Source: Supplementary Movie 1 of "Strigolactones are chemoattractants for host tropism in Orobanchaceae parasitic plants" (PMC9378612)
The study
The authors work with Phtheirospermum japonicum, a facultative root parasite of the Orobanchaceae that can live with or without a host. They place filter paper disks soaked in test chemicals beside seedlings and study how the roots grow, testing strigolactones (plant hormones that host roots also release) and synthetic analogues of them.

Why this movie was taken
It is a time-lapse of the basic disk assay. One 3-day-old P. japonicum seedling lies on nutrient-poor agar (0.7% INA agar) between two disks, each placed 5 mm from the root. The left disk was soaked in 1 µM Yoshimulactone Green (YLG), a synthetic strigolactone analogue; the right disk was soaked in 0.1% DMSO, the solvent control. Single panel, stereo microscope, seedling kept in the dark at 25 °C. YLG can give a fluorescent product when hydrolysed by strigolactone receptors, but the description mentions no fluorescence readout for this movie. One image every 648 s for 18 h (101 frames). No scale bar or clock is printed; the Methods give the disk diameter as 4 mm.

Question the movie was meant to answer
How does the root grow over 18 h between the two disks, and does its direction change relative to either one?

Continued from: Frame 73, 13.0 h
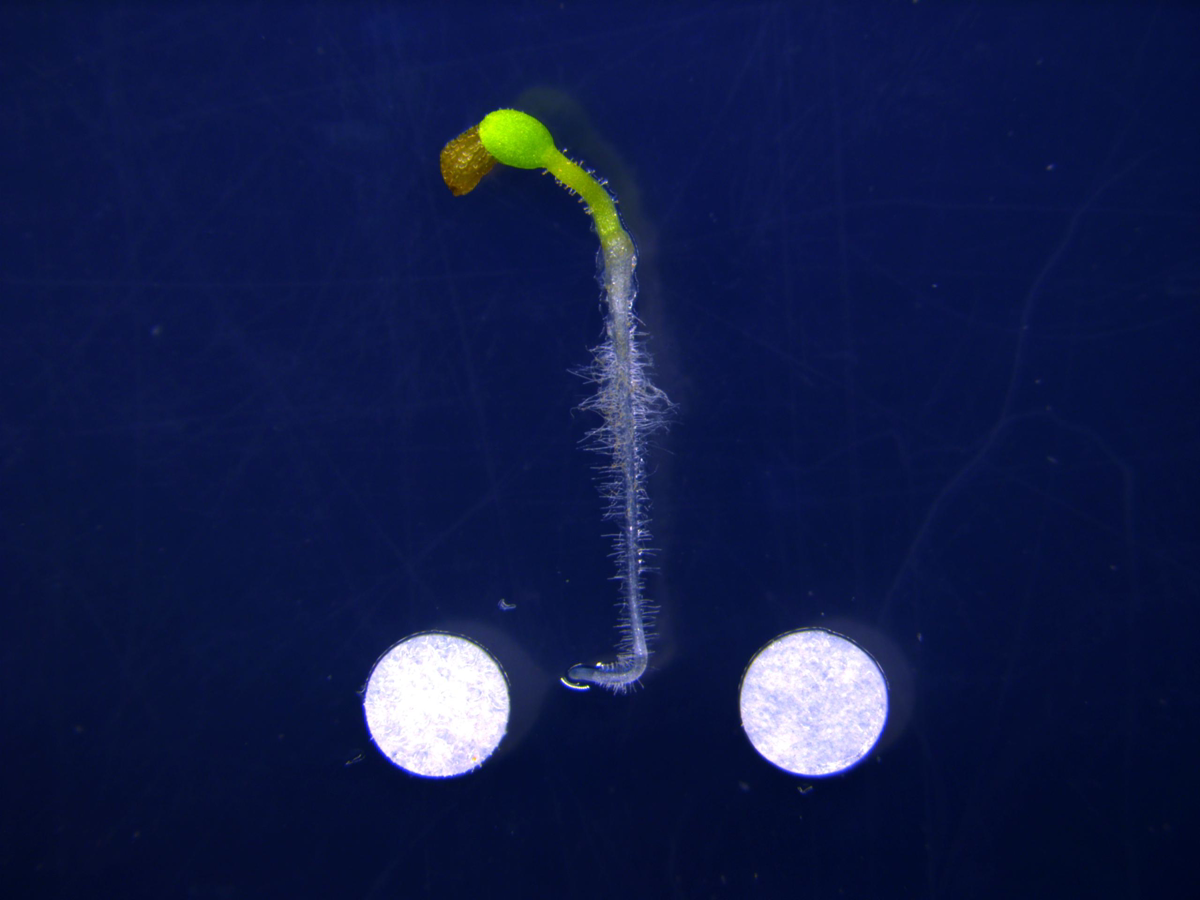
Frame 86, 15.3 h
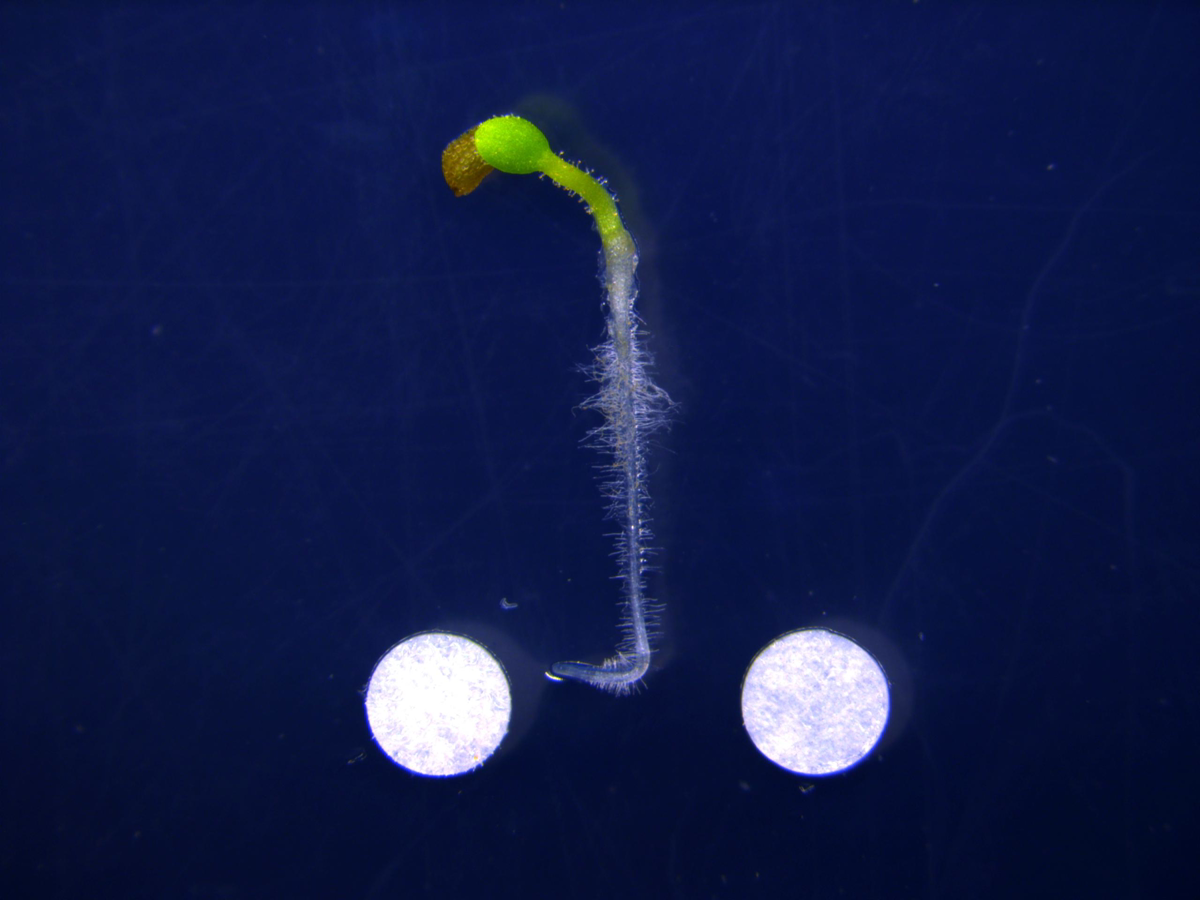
The root is making steady progress toward the YLG disk, with its tip gaining about 0.5 mm in 2.3 h (roughly 0.2 mm/h) and ending a little over 1 mm from the paper's edge. The elbow hardly moves, so lengthening beyond it now becomes forward advance instead of pushing the old root back. At the same time the arch opens out and the bright crescent at the cap, still long at about 14.0 h, shrinks to a small spot by 14.4 h before starting to widen again by 15.3 h. The tip had already been advancing for over an hour before the crescent shrank, and it does not jump forward when that happens. Most of the gain is therefore probably new elongation, with straightening of the arch adding a little, and the shrinking crescent probably shows the cap changing its contact with the gel or meniscus as it moves.

This weakens my suggestion that the arch was steering toward the disk's centre: the tip now runs nearly straight toward the shoot-facing part of the disk. The root has kept its general bias toward YLG, but finer tracking of the gradient is not evident. The seed coat remains attached.

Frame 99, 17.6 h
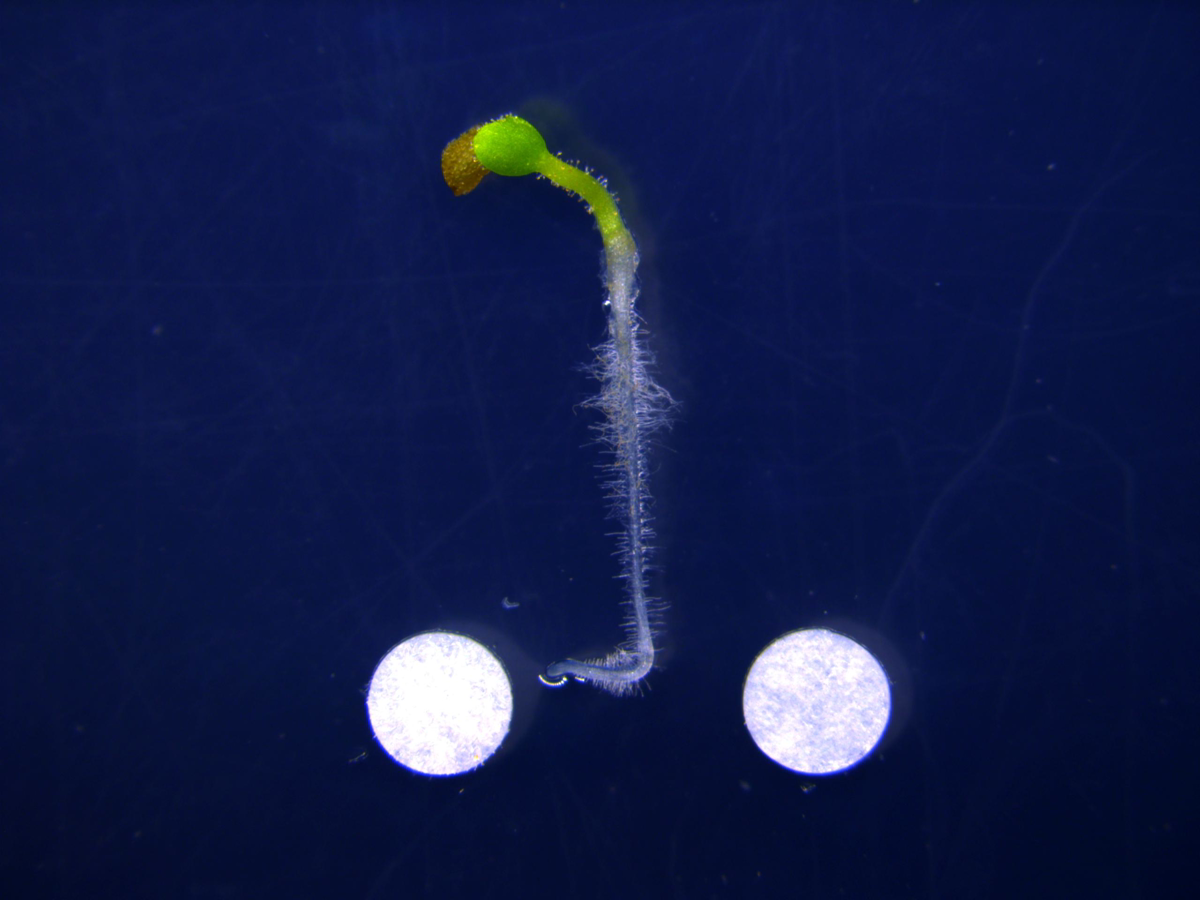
The root's advance has slowed sharply about 1 mm from the YLG disk, although its tip is still changing shape. The tip gains only about 0.1–0.15 mm relative to the disk in 2.3 h and is nearly still between about 16 and 17 h; the elbow edges back only about 0.05 mm toward DMSO, and the last half millimetre curls away from the shoot. The bright crescent widens to cup the cap, and from about 16.0 h a second bright patch appears just behind it. This resembles the arching seen at 13.0 h, so the cap is probably pressing into gel or a meniscus again, with some elongation spent on bowing. Gravitropic bending into the agar or steering toward the disk's centre could contribute.

Hairs on the shoot-facing flank have lengthened and now stand closer to the tip, so cells there are maturing while little new length is added.

The root has thus held its turn toward YLG for about 13 h without reversing. That supports attraction, but one seedling cannot exclude chance.

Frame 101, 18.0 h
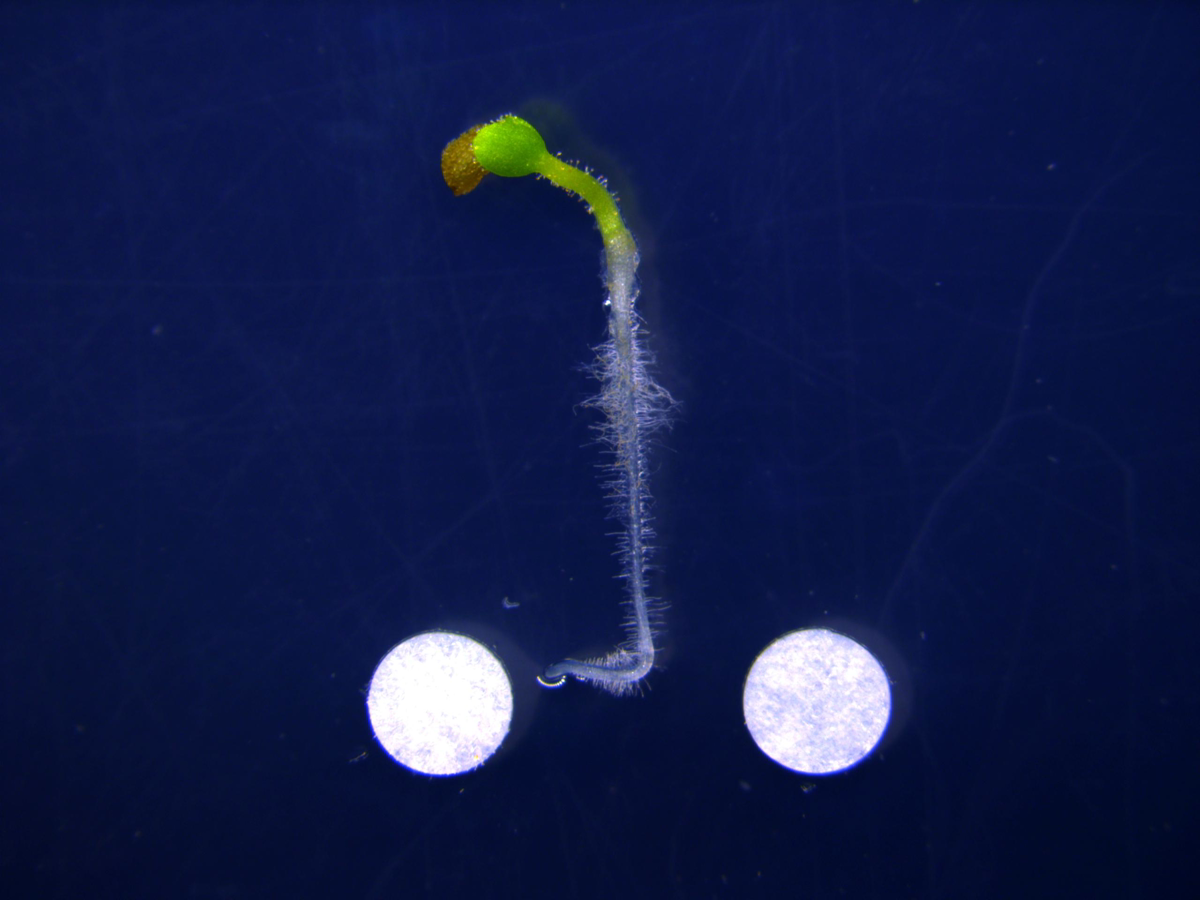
The root ends the recording still committed to the YLG side, with its tip just under 1 mm from that disk. In these last 22 minutes the tip gains less than 0.1 mm, too little to separate confidently from measurement error, and the elbow stays fixed. The second bright patch behind the cap fades by 18.0 h while the crescent under the tip persists, so contact with the gel or water film has probably shifted slightly. The shoot and its clinging seed coat do not visibly change.

Over 18 h, the root stayed between the disks without a sideways bend for about 4 h, turned nearly at right angles toward YLG, then kept that bias through a pause and a later slowdown. This fits positive chemotropism to a diffusing strigolactone analogue, but receptor activity and auxin are not visible, and only replicate seedlings and swapped disk positions could exclude chance or a side bias.

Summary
A *Phtheirospermum* root lengthens as meristem cells expand just behind the tip, and it bends when one flank elongates more than the other. For about 4 h this root stayed midway between the disks, with only about 0.2 mm of apparent advance, and it probably dipped into the agar (its displaced image met the tip by 3.6 h). From about 4.1–4.3 h the DMSO-facing flank outgrew the YLG-facing flank, and by 5.9 h the tip lay nearly across the old axis. Growth then evened out, leaving a fixed elbow that acquired hairs as its epidermis matured. The tip advanced about 0.25 mm/h to 8.3 h, paused from about 9.5 to 12.2 h while the elbow was pushed back, advanced again at about 0.2 mm/h to 15.3 h, then slowed, ending just under 1 mm from the YLG disk at 18.0 h. Probably YLG diffusing through agar gave the tip a directional cue, with uneven auxin producing the curvature; neither was visible. In other work on this species, two KAI2d proteins were important for root tropism to host strigolactones (PMC9397475). Meanwhile the cotyledons swelled partly out of the seed coat, mostly by 1.3 h with a sudden second slip near 11.6 h, but never shed it.

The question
The root turned nearly at right angles toward the YLG disk and kept that side to the end, never bending toward DMSO. The 3.6 h frame shows a tip still midway, the interval from about 4.1 to 5.9 h shows the turn, 8.3 h shows the completed elbow, and 15.3 and 18.0 h show continued approach. For this seedling the movie clearly shows the direction and timing. It only partly answers whether YLG caused the turn: the delay fits diffusion over about 3 mm, but contact with the plate floor, an inbuilt turn like the coiling of Arabidopsis roots on flat nitrate-free plates (PMC7288464), or a side bias in light or plate tilt remains possible. Replicates, swapped disks and DMSO on both sides are needed.

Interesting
1. The tip paused and restarted. From about 9.5 to 12.2 h it stood still while the elbow moved back about 0.15 mm, so the segment kept lengthening against something that held the cap. Advance restarted with the cap's bright crescent still long, so the crescent marks contact but not how strongly the root is blocked. I am fairly sure of the order, less of the mechanics; side-view imaging in softer or stiffer agar would test it.

2. Root hairs came closer to the tip, from about 2.5 mm at the start to about 1.4 mm by 3.6 h and 1 mm by 5.9 h, mostly before the turn and with little advance. The elongation zone may have shortened through ordinary slow growth, drying, contact or YLG itself; thinning of the water film may also have exposed hairs. The change is clear, its cause uncertain. Measuring cell lengths and hair positions with YLG or DMSO on both sides would separate these.

3. Short hairs with knob-like ends stand along the hypocotyl, probably glandular trichomes. They are already present at 0 h under the water film, so their growing clarity mostly reflects drying. On the cotyledon, similar projections become distinct only late, by 15.3 h, and may be newly grown or newly exposed. Higher magnification at controlled humidity, comparing YLG with DMSO, would tell.

